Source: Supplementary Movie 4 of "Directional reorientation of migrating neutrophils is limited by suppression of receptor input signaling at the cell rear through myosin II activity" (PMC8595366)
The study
The authors use light to switch on a receptor at one spot on a migrating cell and test what is needed to overwrite existing front-rear polarity. The cells are human neutrophil-like HL60 cells crawling in straight microfluidic channels (6 µm wide, 3 µm high) with serum as attractant. They express parapinopsin, a light-activated Gαi-coupled receptor.

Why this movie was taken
To follow myosin II during local receptor activation. The cells also express myosin regulatory light chain tagged with mScarlet (Myl9-mScarlet) and a cytosolic fluorescent protein used to outline the cell. Four different cells are shown side by side, each with the authors' class label printed below. In each pair, left is raw myosin intensity (grey) and right is the same signal in pseudocolour (blue low, yellow high; same scale for all cells). No drug is mentioned. Cells migrate undisturbed for 60 s; then 12 light pulses, 3 s apart, are aimed at the cell rear (magenta circle), starting at about t = 0. Images every 3 s; the clock runs from -60 to 177 s. Scale bar 25 µm.

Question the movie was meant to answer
How do each cell's movement, shape and myosin distribution behave before, during and after brief receptor activation at its rear?

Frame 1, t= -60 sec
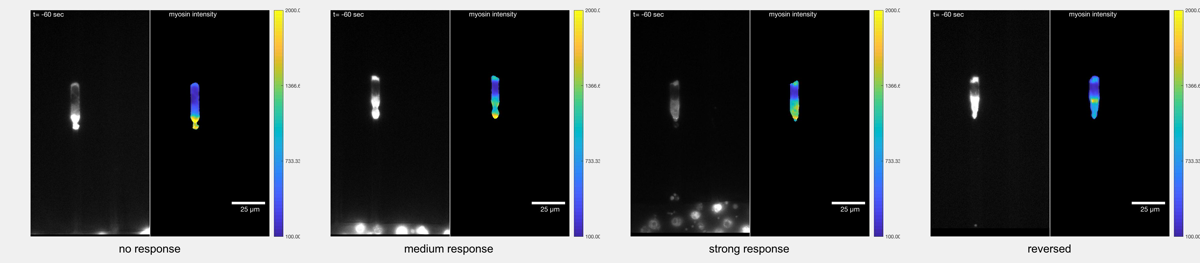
These neutrophil-like HL60 cells move by keeping two opposed programmes apart. From other work in neutrophils, Gαi-coupled receptors at the front drive Rac and Cdc42 and branched actin assembly that pushes the leading edge, while RhoA and ROCK at the back activate myosin II, which squeezes the rear forward and suppresses protrusion there. Each side reinforces itself and inhibits the other locally, so polarity tends to persist (PMC10150694). Light on parapinopsin will deliver a front-type Gαi signal to the myosin-rich rear, testing whether that rear can be overwritten. Myl9-mScarlet reports where myosin II sits, not directly how active it is.

A minute before stimulation, all four cells are already polarized, with a blunt front plugging the channel and a tapering rear; one frame cannot show speed, but this shape fits cells crawling away from the round cells at the channel entrance. Myosin differs in arrangement; amounts cannot be compared because each cell is displayed at its own gain. The "no response" cell packs it into a pinched, knobbed tail (uropod), leaving its body poor in myosin apart from a faint front rim. The "medium" cell has it in patches along the rear half plus a front cap, the "strong" cell spreads it through the rear, and the "reversed" cell peaks in mid-cell, ahead of a long myosin-rich tail. Whether this predicts their responses is still open.

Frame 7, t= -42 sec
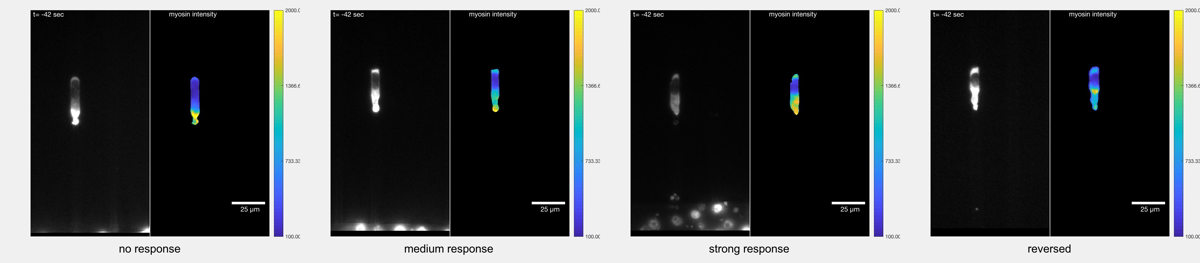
All four cells keep crawling away from the entrance, which confirms the polarity inferred from their shapes. Each advances roughly 4 to 7 µm in 18 s (about 12 to 23 µm/min), with the "no response" cell slowest and the "reversed" cell fastest. Front and rear move nearly together, so front protrusion and tail retraction are coupled. This is the baseline, with no light delivered yet.

Myosin II stays rear-weighted while the rear changes shape. The "no response" cell holds its concentrated uropod pool as it moves. In the "medium" cell the beaded rear stretches into a smoother, narrower tail, and in the "reversed" cell the tail thins behind a myosin peak that stays ahead of its tip. Such reshaping probably reflects contraction and retraction of the confined cortex. In the "strong" cell Myl9 through the rear half is steady, with the tail tip varying by only about 10%; the apparent flashes come from a colour map that is rescaled from image to image. Its myosin baseline is therefore quiet, and later changes larger than this can count as real.

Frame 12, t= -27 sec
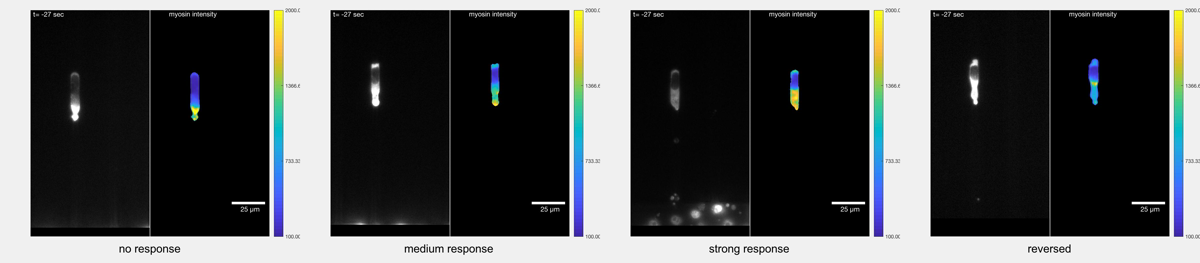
The four cells keep their polarity and continue crawling undisturbed. Three advance front and rear about 3 to 5 µm in 15 s, while the "reversed" cell pushes its front about 6 µm and its tail only 4 µm, so it lengthens by nearly 2 µm: its protrusion is outrunning tail retraction. The entrance cells leave view only because the imaged field follows the migrating cell.

Myosin II remains rear-weighted while being redistributed locally. The "strong" cell keeps the same overall rear level, but the tail tip loses a little Myl9 while the forward part of the rear pool gains about a fifth, so the pool is shifting rather than growing. Local cortical flow or compaction could do this. The "no response" cell carries its brightest myosin at the pinched base of the uropod, with less at the tip, as expected if contraction there squeezes the body forward. The "medium" cell retains a myosin-rich tail knob, and the "reversed" cell still has its sharp mid-cell peak ahead of a long, thin tail. Both of these cells also keep some myosin at the front, so polarity here is an imbalance between the ends, not complete exclusion.

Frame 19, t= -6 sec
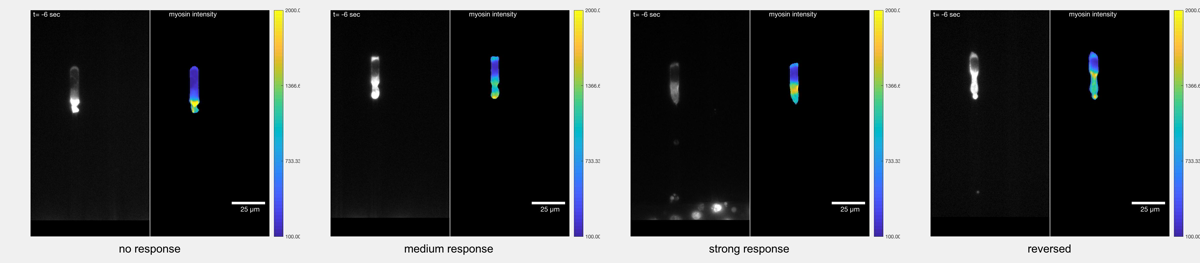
All four cells are still unstimulated and polarized. Each front and rear advances about 4 to 6 µm in 21 s, but the "reversed" cell is running down: its front moved at about 24 µm/min until -24 s and about half that since, and its tail slows too. As it slows, its sharp mid-cell Myl9 peak falls by about a third and spreads forward into the body, while the level along its tail hardly changes. Its polarity is therefore already weakening before any light, for a reason this movie does not show.

In the "medium" cell a neck of about 4 µm persists ahead of the tail while the tail behind it rounds from about 5 to 6 µm. Myl9 around the neck varies by only about 10%, so tension already present can squeeze cytoplasm into the tail without obvious new recruitment.

The "strong" cell loses about a quarter of the signal from its tail tip while the band farther forward gains a similar amount, with the rear total unchanged. The "no response" cell keeps its concentrated uropod pool. Rear myosin can thus shift without light or loss of direction, so its exact position alone does not set polarity from moment to moment.

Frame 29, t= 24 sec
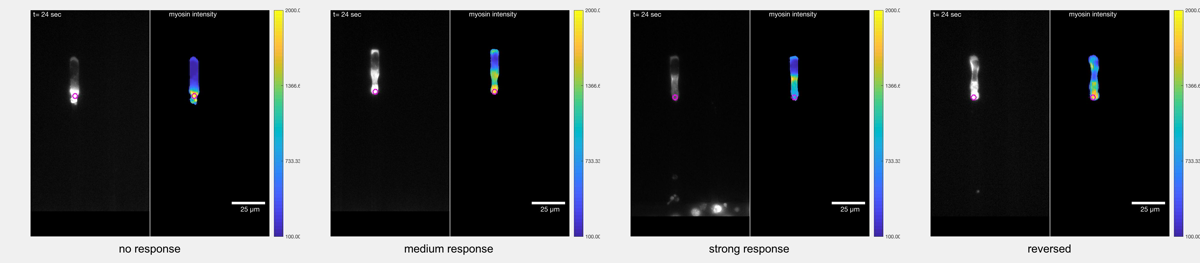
Gαi signalling has now been triggered at the four rears, and within about 20 s the same input is giving different outcomes. The "no response" cell keeps both ends moving, about 7 µm in 30 s, with its myosin II still concentrated at the uropod base, so its contractile rear has not been overridden. The "medium" cell's tail stops within about 10 s of the first pulse while its front coasts on before slowing, stretching the cell by about 2 µm; its Myl9 zone spreads forward from the neck. Rear retraction fails first here, as expected if the signal weakens contraction locally.

The "strong" cell advances until about 12 to 18 s, then both ends begin to slip back. Its rear Myl9 falls by about a quarter near the target while a band farther forward brightens and shifts toward mid-cell. Local Rac/Cdc42 signalling may be displacing rear myosin, and the drop exceeds this cell's earlier variation in the same region.

The "reversed" cell had already stopped its front by about -6 s and its tail by about 0 s. Its front now withdraws 2 to 3 µm and the stimulated tail broadens, while Myl9 there stays about level and the mid-cell band spreads toward the old front. The light probably tipped a stalled cell backward, but it cannot be credited with the stall itself.

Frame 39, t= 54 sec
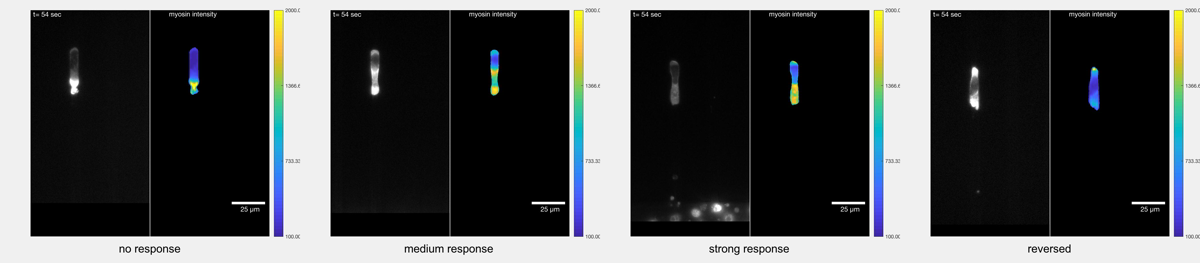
The "reversed" cell now moves back toward the entrance, both ends by about 7 to 9 µm, and the motion continues after the last pulse (about 36 s). The old rear broadens and extends a lopsided tip, while the old front tapers into a new tail. Myl9 climbs at that new tail from about 36 s, roughly tripling by 54 s to become the brightest part of the cell, but the old rear tip keeps most of its own signal; what empties is the middle. Backward motion therefore began before myosin reached the new tail and without clearing it from the old one. In HL-60 cells, Rac activation at one end raises Rho and myosin light chain at the other (PMC13279283), which could build this tail; carriage by cortical flow is also possible.

The "strong" cell is also going backward, by 3 to 4 µm. Its tail swells to nearly 7 µm behind a waist, and the mid-cell myosin band there fades by about a third, while the swollen rear stays at its lowered level. The "medium" cell stalls, slipping back less than 1 µm, its rear Myl9 about a quarter below the level before light. The "no response" cell still advances about 7 µm with its uropod pool intact.

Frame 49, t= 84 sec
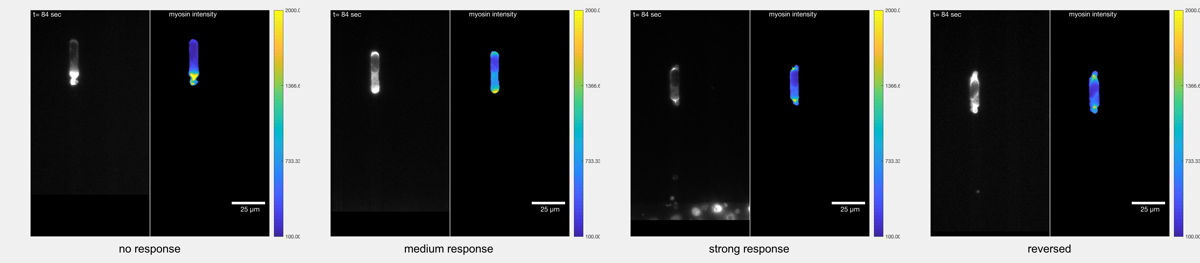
The three responding cells enter an undecided state in which myosin II gathers as caps at both ends, although the last pulse was about 50 s ago. The "strong" cell's front retreats another 4 µm by about 78 s; its tail pushes back until about 60 s, then turns and retracts, leaving the cell 3 to 4 µm shorter at about 75 s. Counting from its turning point, it has backed up about 6 µm at the rear and nearly 9 µm at the front. As it shortens, Myl9 leaves the rear body and concentrates into sharp arcs at the two tips, the tail arc brighter than any rear signal before light. The "medium" cell's waist fills out, both its caps brighten, and its tail begins to advance from about 75 s, about 1.5 µm.

The "reversed" cell backs up about 4 to 5 µm more until about 72 s, then its new front narrows into a knob and retracts about 2 µm, with Myl9 peaking just behind the knob. Its new polarity is not yet stable. Probably both ends now contract and inhibit each other about equally.

The "no response" cell advances another 6 to 7 µm with its uropod pool intact, showing how a persistently concentrated rear accompanies stable polarity, though not that it causes it.

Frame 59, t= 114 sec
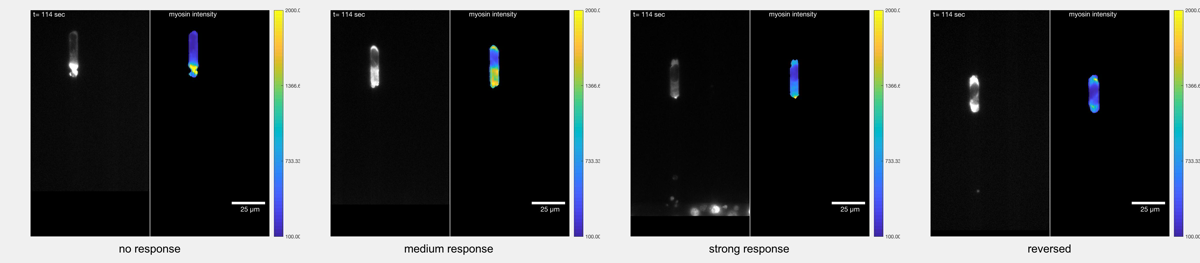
The old polarity is reasserting itself in the "medium" and "strong" cells, so transient Gαi input disturbed their rear programme without replacing it. Both again crawl away from the entrance by about 4 to 5 µm in 30 s, front and tail nearly together, although still more slowly than before light. The "strong" cell restarts with its rear body well below its myosin level before light but with a small, intense Myl9 cap at the tail tip, while the front arc broadens and softens. In the "medium" cell a bright tail cap is also present as movement resumes, and its signal then spreads gradually through the rear half. A full rear pool is therefore not needed to resume forward motion, though a concentrated tail cap may be; probably surviving front signalling or residual RhoA asymmetry also biases recovery.

The "reversed" cell stays undecided: its newer tail retracts about 3 µm while the opposite end stays nearly still, leaving a shorter, rounder cell with myosin caps at both ends. Two contractile ends could explain this stall.

The "no response" cell advances another 6 to 7 µm, its uropod tip changing shape behind a stable myosin-rich base.

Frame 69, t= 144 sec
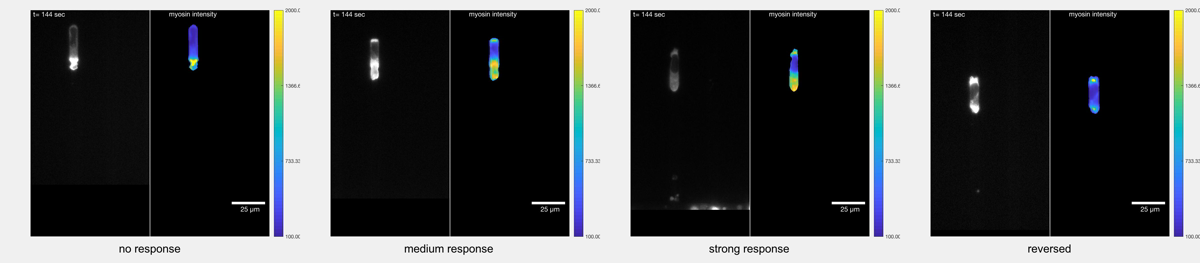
The "medium" and "strong" cells are consolidating forward polarity, but by different routes. In the "strong" cell, the intense tail cap dims by about a quarter as the rear half behind the cell body brightens by about 15%, and the tail rounds: myosin is spreading from the cap into a broader rear pool. The front extends about 8 µm as a narrow, irregular tip while the tail advances about 5 µm, so the cell lengthens. Because movement restarted before this pool formed, rear contractility probably reinforces recovered polarity, perhaps as cortical flow carries myosin backward.

The "medium" cell advances about 5 µm with a steady myosin gradient. Its rear pool stays nearly constant, and only the brighter tail tip fades slightly, so continuous crawling goes with a stable rear rather than with visible contraction pulses; abrupt flashes in the colour map are rescaling between images.

The "reversed" cell barely moves, with myosin still capping both ends and little between them, fitting a continued standoff. The "no response" cell advances about 5 µm with its uropod-base pool intact.

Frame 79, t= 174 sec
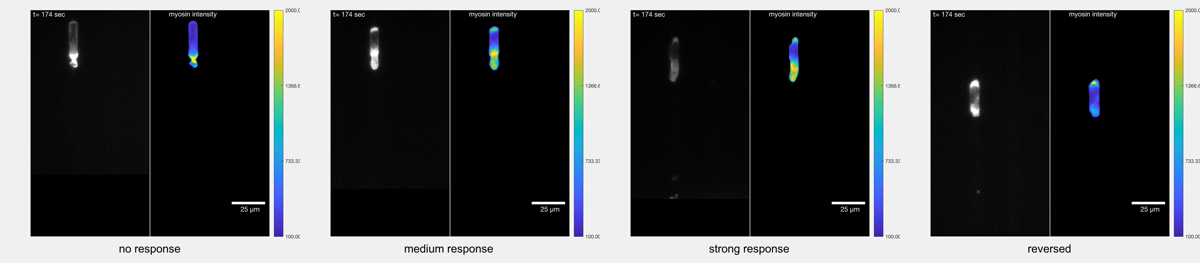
The "medium" and "strong" cells are back to persistent forward crawling, each moving its front and tail about 7 to 9 µm in 30 s (roughly 15 to 18 µm/min), close to their speeds before light. Their original polarity circuit therefore outlasted the Gαi pulse. In the "medium" cell a shallow waist re-forms ahead of a rounded tail, and Myl9 rises about 10% at the waist's shoulder while the tail bulb stays a little dimmer, a rear arrangement like the one before light. The "strong" cell keeps Myl9 in its rear half, but its tail tip dims by about a fifth and the peak moves forward along one side, as it also did before light without losing direction.

The "reversed" cell creeps about 2 to 3 µm toward the entrance, both ends together. Myl9 weakens slightly at that leading end and stays stronger at the opposite end, so the standoff is perhaps beginning to resolve in favour of the new polarity, though the shift is small.

The "no response" cell now slows, advancing only 2 to 3 µm in 30 s, less than half its earlier rate, although its uropod base stays myosin-rich and pinches again. A concentrated rear thus maintains direction here but does not by itself fix speed.

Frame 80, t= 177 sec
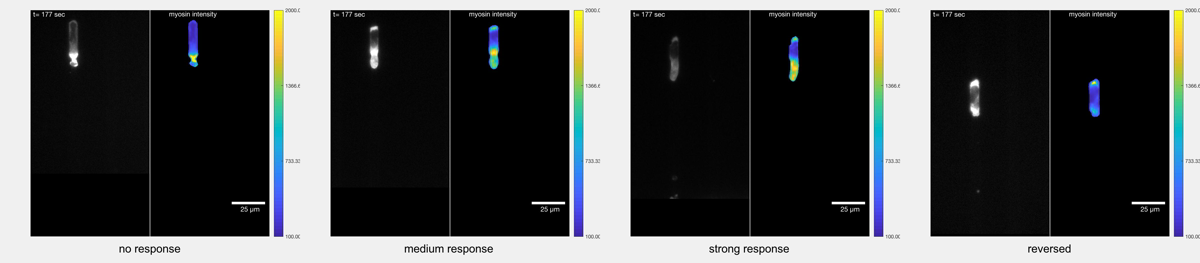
All four cells hold the states they had reached 3 s earlier, so the movie ends without a further change of direction. The "medium" cell advances by less than 1 µm, consistent with its recovered speed. Its myosin II band stays at the waist and travels with the cell, as expected for a contractile zone kept at the rear. The "strong" cell keeps its rear-weighted Myl9, and the "no response" cell its pinched, myosin-rich uropod base. The "reversed" cell still has myosin at both ends, stronger at the trailing one, and 3 s is too short to show whether its new polarity will win.

Overall, the same brief Gαi input left one cell's polarity intact, stalled one, sent one temporarily backward before both of these recovered, and turned one back without a settled new front by the end. Probably the strength of existing front-rear feedback sets the outcome, and the "reversed" cell had already slowed before light. Four cells cannot establish that, and Myl9 localization does not measure myosin activity.

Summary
Neutrophil-like cells stay polarized because protrusion at the front and myosin II contraction at the rear inhibit each other locally (PMC10150694). Before light, all four cells crawl away from the entrance with rear-weighted Myl9, but the "reversed" cell slows from about -24 s and its front has stopped by about -6 s. Light pulses (about 0 to 36 s) then deliver a front-type Gαi signal to the rear. The "no response" cell keeps crawling with its uropod pool intact, slowing only in the last 30 s. The "medium" cell's tail stops within about 10 s and the whole cell stalls. The "strong" cell loses about a quarter of its rear myosin by 24 s, then backs up about 6 µm at the rear and nearly 9 µm at the front by 60 to 78 s. Both form myosin caps at the two ends, resume forward movement by 114 s and approach their earlier speeds by 174 s. The "reversed" cell backs up about 14 µm by 72 s as its old front becomes a myosin-rich tail, then stalls with myosin at both ends and creeps backward at the end. Probably pre-existing feedback lets polarity outlast a brief signal.

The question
The movie answers the question clearly as a description of these four cells, but only partly as an explanation. Before light, all move forward with myosin weighted to the rear, one of them losing speed. During and just after it (24 and 54 s), they continue, stall, back up or reverse. In the "medium" and "strong" cells rear myosin falls and the myosin-rich zone shifts toward mid-cell; the "reversed" cell broadens its old rear, empties its middle and builds a myosin-rich new tail while keeping myosin at the old rear. Afterwards (84 to 177 s), two disturbed cells recover a rear-weighted pool and forward movement, while the reversed cell remains shorter and nearly stalled between two caps. One cell per class, no unstimulated control, slowing before light in the reversing cell, and Myl9 location rather than activity prevent causal conclusions. The colour map is rescaled between images, so its abrupt flashes are not myosin pulses.

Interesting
First, reversal does not need the old rear cleared of myosin. The "reversed" cell backs up while its tail Myl9 stays about level, and its new tail fills only from about 36 s. In HL-60 cells Rac activation at one end raises Rho and myosin light chain at the other (PMC13279283), which could explain this. I am fairly confident of the order, less of the cause. Imaging Rac and RhoA sensors with Myl9 would test it.

Second, recovery passes through sharp end caps. The "strong" and "medium" cells gather myosin at both tips by about 75 to 84 s, and forward motion resumes with an intense tail cap that later spreads into a rear pool. The tail cap may decide which end retracts. The caps are clear, but their role is a guess; inhibiting ROCK or activating RhoA at one cap would test it.

Third, the state before light may bias the outcome. The least responsive cell has the tightest uropod pool, and the reversing cell had already stalled as its mid-cell myosin band spread forward. One cell each makes this weak. Scoring speed and myosin concentration before light against outcome in many cells, with unstimulated controls to count spontaneous stalls, would test it.

